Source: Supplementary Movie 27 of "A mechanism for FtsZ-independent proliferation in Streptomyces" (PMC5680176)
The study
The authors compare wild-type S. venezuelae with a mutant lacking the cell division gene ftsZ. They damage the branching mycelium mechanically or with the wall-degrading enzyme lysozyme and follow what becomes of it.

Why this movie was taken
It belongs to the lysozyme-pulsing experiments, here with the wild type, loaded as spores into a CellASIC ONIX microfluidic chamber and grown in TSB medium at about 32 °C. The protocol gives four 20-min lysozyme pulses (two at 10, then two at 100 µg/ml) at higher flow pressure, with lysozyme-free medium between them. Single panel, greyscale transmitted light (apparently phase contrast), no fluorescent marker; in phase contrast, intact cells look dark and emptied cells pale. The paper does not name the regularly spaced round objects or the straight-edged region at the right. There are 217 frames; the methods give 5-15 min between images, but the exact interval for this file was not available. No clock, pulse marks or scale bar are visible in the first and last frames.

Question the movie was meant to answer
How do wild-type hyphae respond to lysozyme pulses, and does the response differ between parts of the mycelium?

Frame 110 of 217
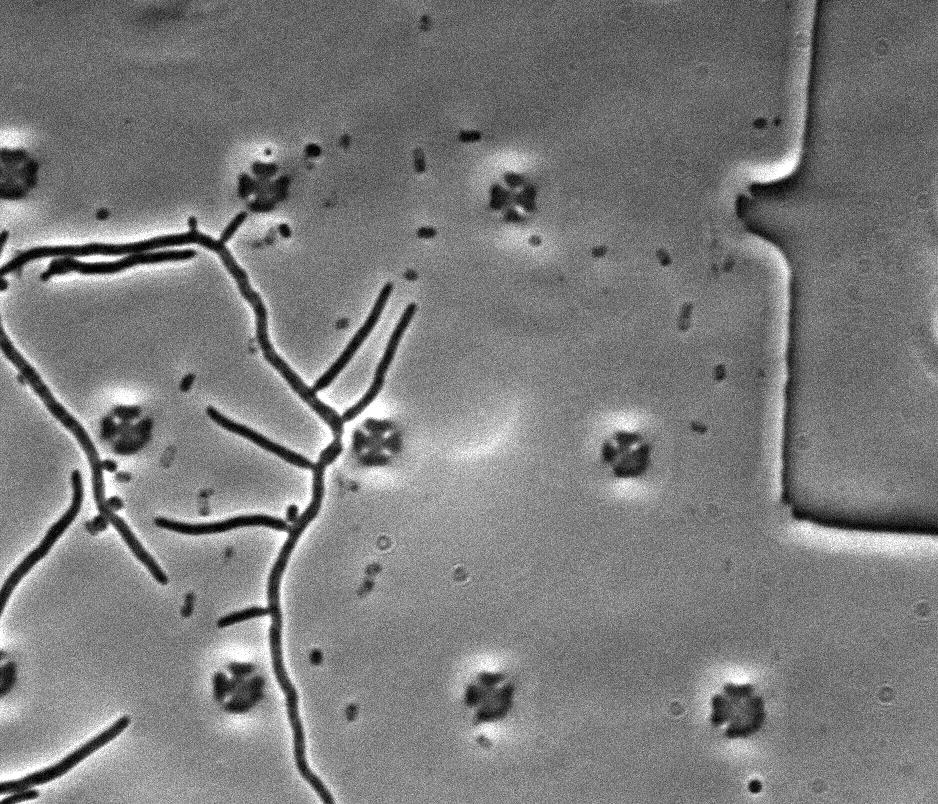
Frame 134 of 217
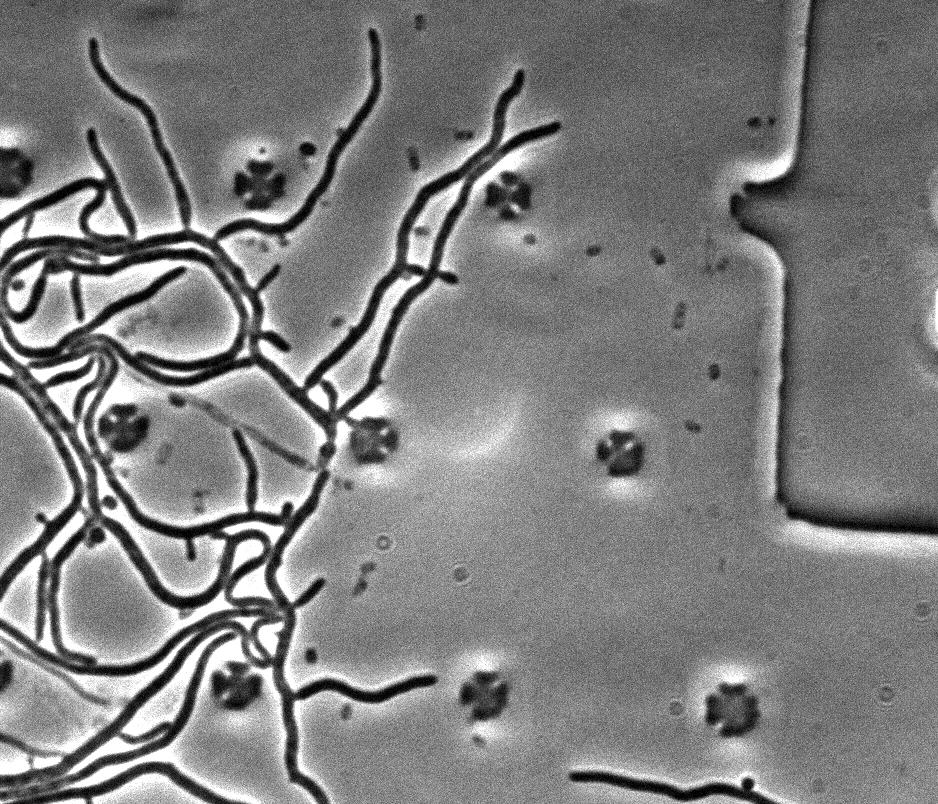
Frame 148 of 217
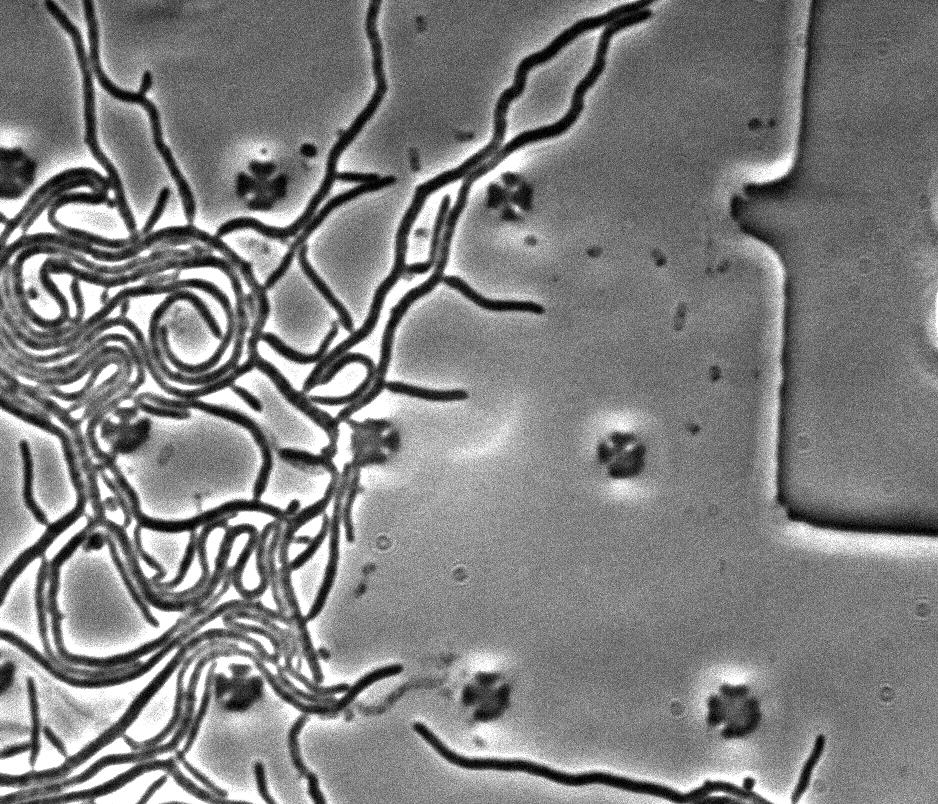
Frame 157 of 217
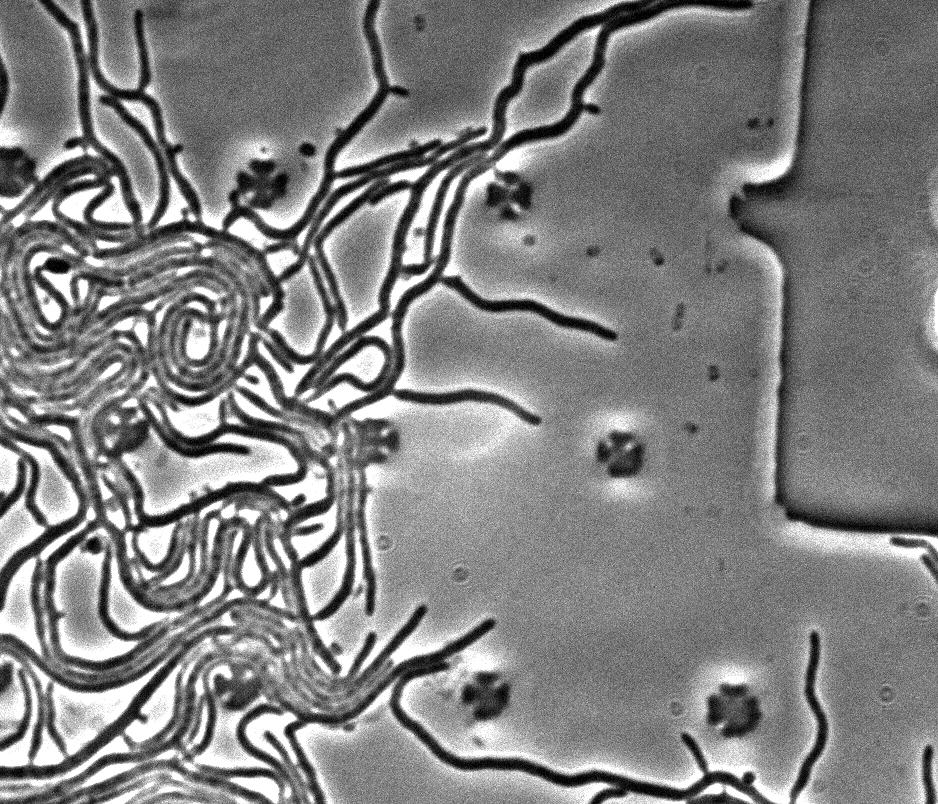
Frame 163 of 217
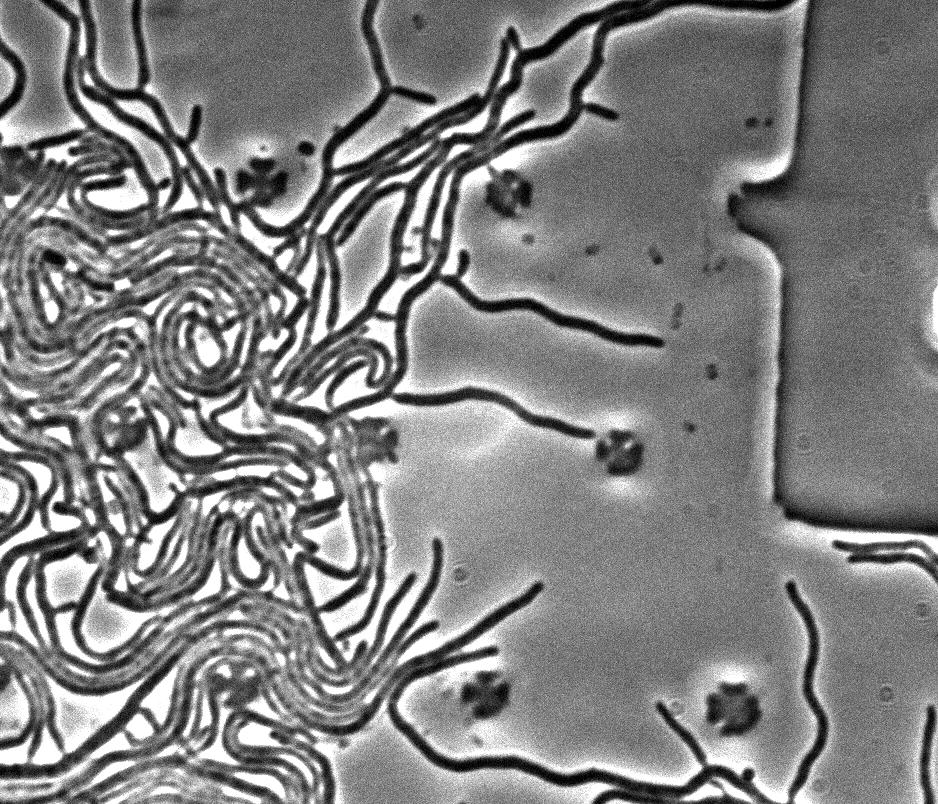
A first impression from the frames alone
One lysed compartment cuts the founder hypha in two, both parts survive, and living hyphae refill the gap. Seen: around frame 120 the parent stretch below the branch base pales while the hypha above and below stays dark. Both sides keep producing growth. By frames 142-148 dark tips extend into the pale stretch and along the path of the ghost branch. Known: cross-walls can confine loss of contents in Streptomyces. Inference: the old spore-proximal segment is dispensable, and lysis works as fragmentation into independent living units. The regrowing tip may use the empty wall as a track or grow inside it (intrahyphal growth). The notes call it same-path regrowth and do not settle inside versus alongside.

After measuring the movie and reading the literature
Bacterial filament regrows along its own dead segment
When one segment of a Streptomyces filament empties under lysozyme, a living neighbour can start growing from its exposed end along the path of the empty wall, seen for 3 of 10 emptied segments followed; whether it grows inside that wall is likely in one case but unproven.

What could not be tested comes first: there is no wall or membrane label, so neither the cross-walls nor growth inside an old wall can be seen directly, and lysozyme pulses are not marked.

A Streptomyces hypha is a tube divided by occasional cross-walls. The first reader saw one stretch of the founder hypha go pale, both neighbours survive, and dark growth return along the pale path. The event is real. Between frames 119 and 120 the parent stretch below a branch pales; the branch follows over about ten frames, while the hypha above and below stays dark and keeps branching. Focus and contrast do not explain it.

The timing given was wrong. The parent gap closes by frame 136: the lower unit's end hesitates for about seven frames, then advances about 4 px per frame, half the speed of a free tip. A landmark on the lower hypha barely moves, so this is growth. On reaching the spore-side unit the new segment bows outward. The later shoot at frames 145-150 runs beside the ghost branch.

The same thing happens once in Movie 28 and once in Movie 29, two of four other movies. It is not the rule: 3 of 10 ghosts I followed were refilled along their path, and only one of the two flanking ends did so each time.

Inside or alongside? In Movie 29 the front is centred on the ghost to within a pixel, slightly narrower than it, and when the filled hypha later moved 14-18 px no empty wall remained. In Movie 28 the ghost stays joined to the tip as both swing, and none remains behind. But there the new rod is as wide as the ghost and wider than the live branch it replaced, which a confined tube should not be unless the old wall gave way. A ghost near an unrelated hypha stayed visible, so the test can detect one. I hold inside growth likely in Movie 29, open in Movie 28 and the main movie.

The source paper already uses this event. Fig. 3b shows it, marks presumed cross-walls, and points an arrow at the regrowing end. Only the path along or inside the empty wall is left undescribed. Intrahyphal growth is long known in fungi (established knowledge); ten searches of open papers found no live-imaged bacterial case. 'Independent units' exceeds the data, since none separated.

A pulse-labelled old wall with a membrane dye would decide it.

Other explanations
1. Out of focus or overlain. Against: neighbours and support stay sharp, paleness lasts about 14 frames. 0.02.
2. Unrelated hypha crossing by chance. Against for the gap: front continuous with the old lower end frame by frame, same in Movies 28 and 29. 0.03. The origin of the main shoot at frame 145 (S-bend or spore-side bulge) could not be told apart.
3. Passive sliding of the lower hypha. Against: stub moves 5 px or less over 127-135 while the front moves over 30 px; in Movie 29 the front moves about 50 px while the tracked left-unit template moves 1 px or less, though this template is on the opposite side from the growing unit. 0.03.
4. Ghost refills with cytoplasm without a new tip. Against: sharp front at steady free-tip-like speed, continuing elongation and buckling after the gap closes. For: the wide rod in Movie 28. 0.05-0.1.
5. Tip grows on the outside, dragging or digesting the ghost at contact. For: phase contrast cannot resolve a wall round a dark hypha; narrow width may be taper; Movie 28 rod is wider than the old branch; halo could hide a faint ghost. Against: coaxial advance, no remnant after displacement, other ghosts persist (Movie 29 side branch to frame 107). About 0.35 for Movie 29, 0.5 for Movie 28.

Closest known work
PMC5680176 (source, opened): nearest. Same event, contained lysis and regrowth arrow. What is left as new is only the path: regrowth along, possibly inside, the dead wall, and bridging.
PMC8748795 (SepX, opened at passages): S. venezuelae without cross-walls has a fitness penalty and frequent lysis; no regrowth into lysed compartments in the passages read.
PMC4990651 (opened at passages): dead and live segments alternate in young S. coelicolor hyphae and live cells grow on; no live imaging of refilling in the passages read.
PMC5519613 and PMC7138781 (abstracts only): fungal apical compartments keep growing after the neighbour is dissected.
PMC5567307 (abstract only): intrahyphal hyphae in a Cryphonectria wall mutant.
Intrahyphal growth in fungi is established knowledge; older actinomycete reports may exist outside the open set (memory lead, untested).

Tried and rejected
Inside versus beside in the main parent gap from cross-profiles: short faint ghost and strong halo, not decisive. Free-tip tracking used only for frames 126-135, since that tip then stopped. Movie 29 front values for frames 91-94 in a check are invalid because the hypha had left the path. The width argument failed in Movie 28. Ten literature searches were run, the last two finding nothing closer. No ftsZ-mutant movie was opened, so dependence on cross-walls is untested here. An earlier draft of this report named a paper id I had not seen and a lag of up to 55 min; both are removed or corrected.

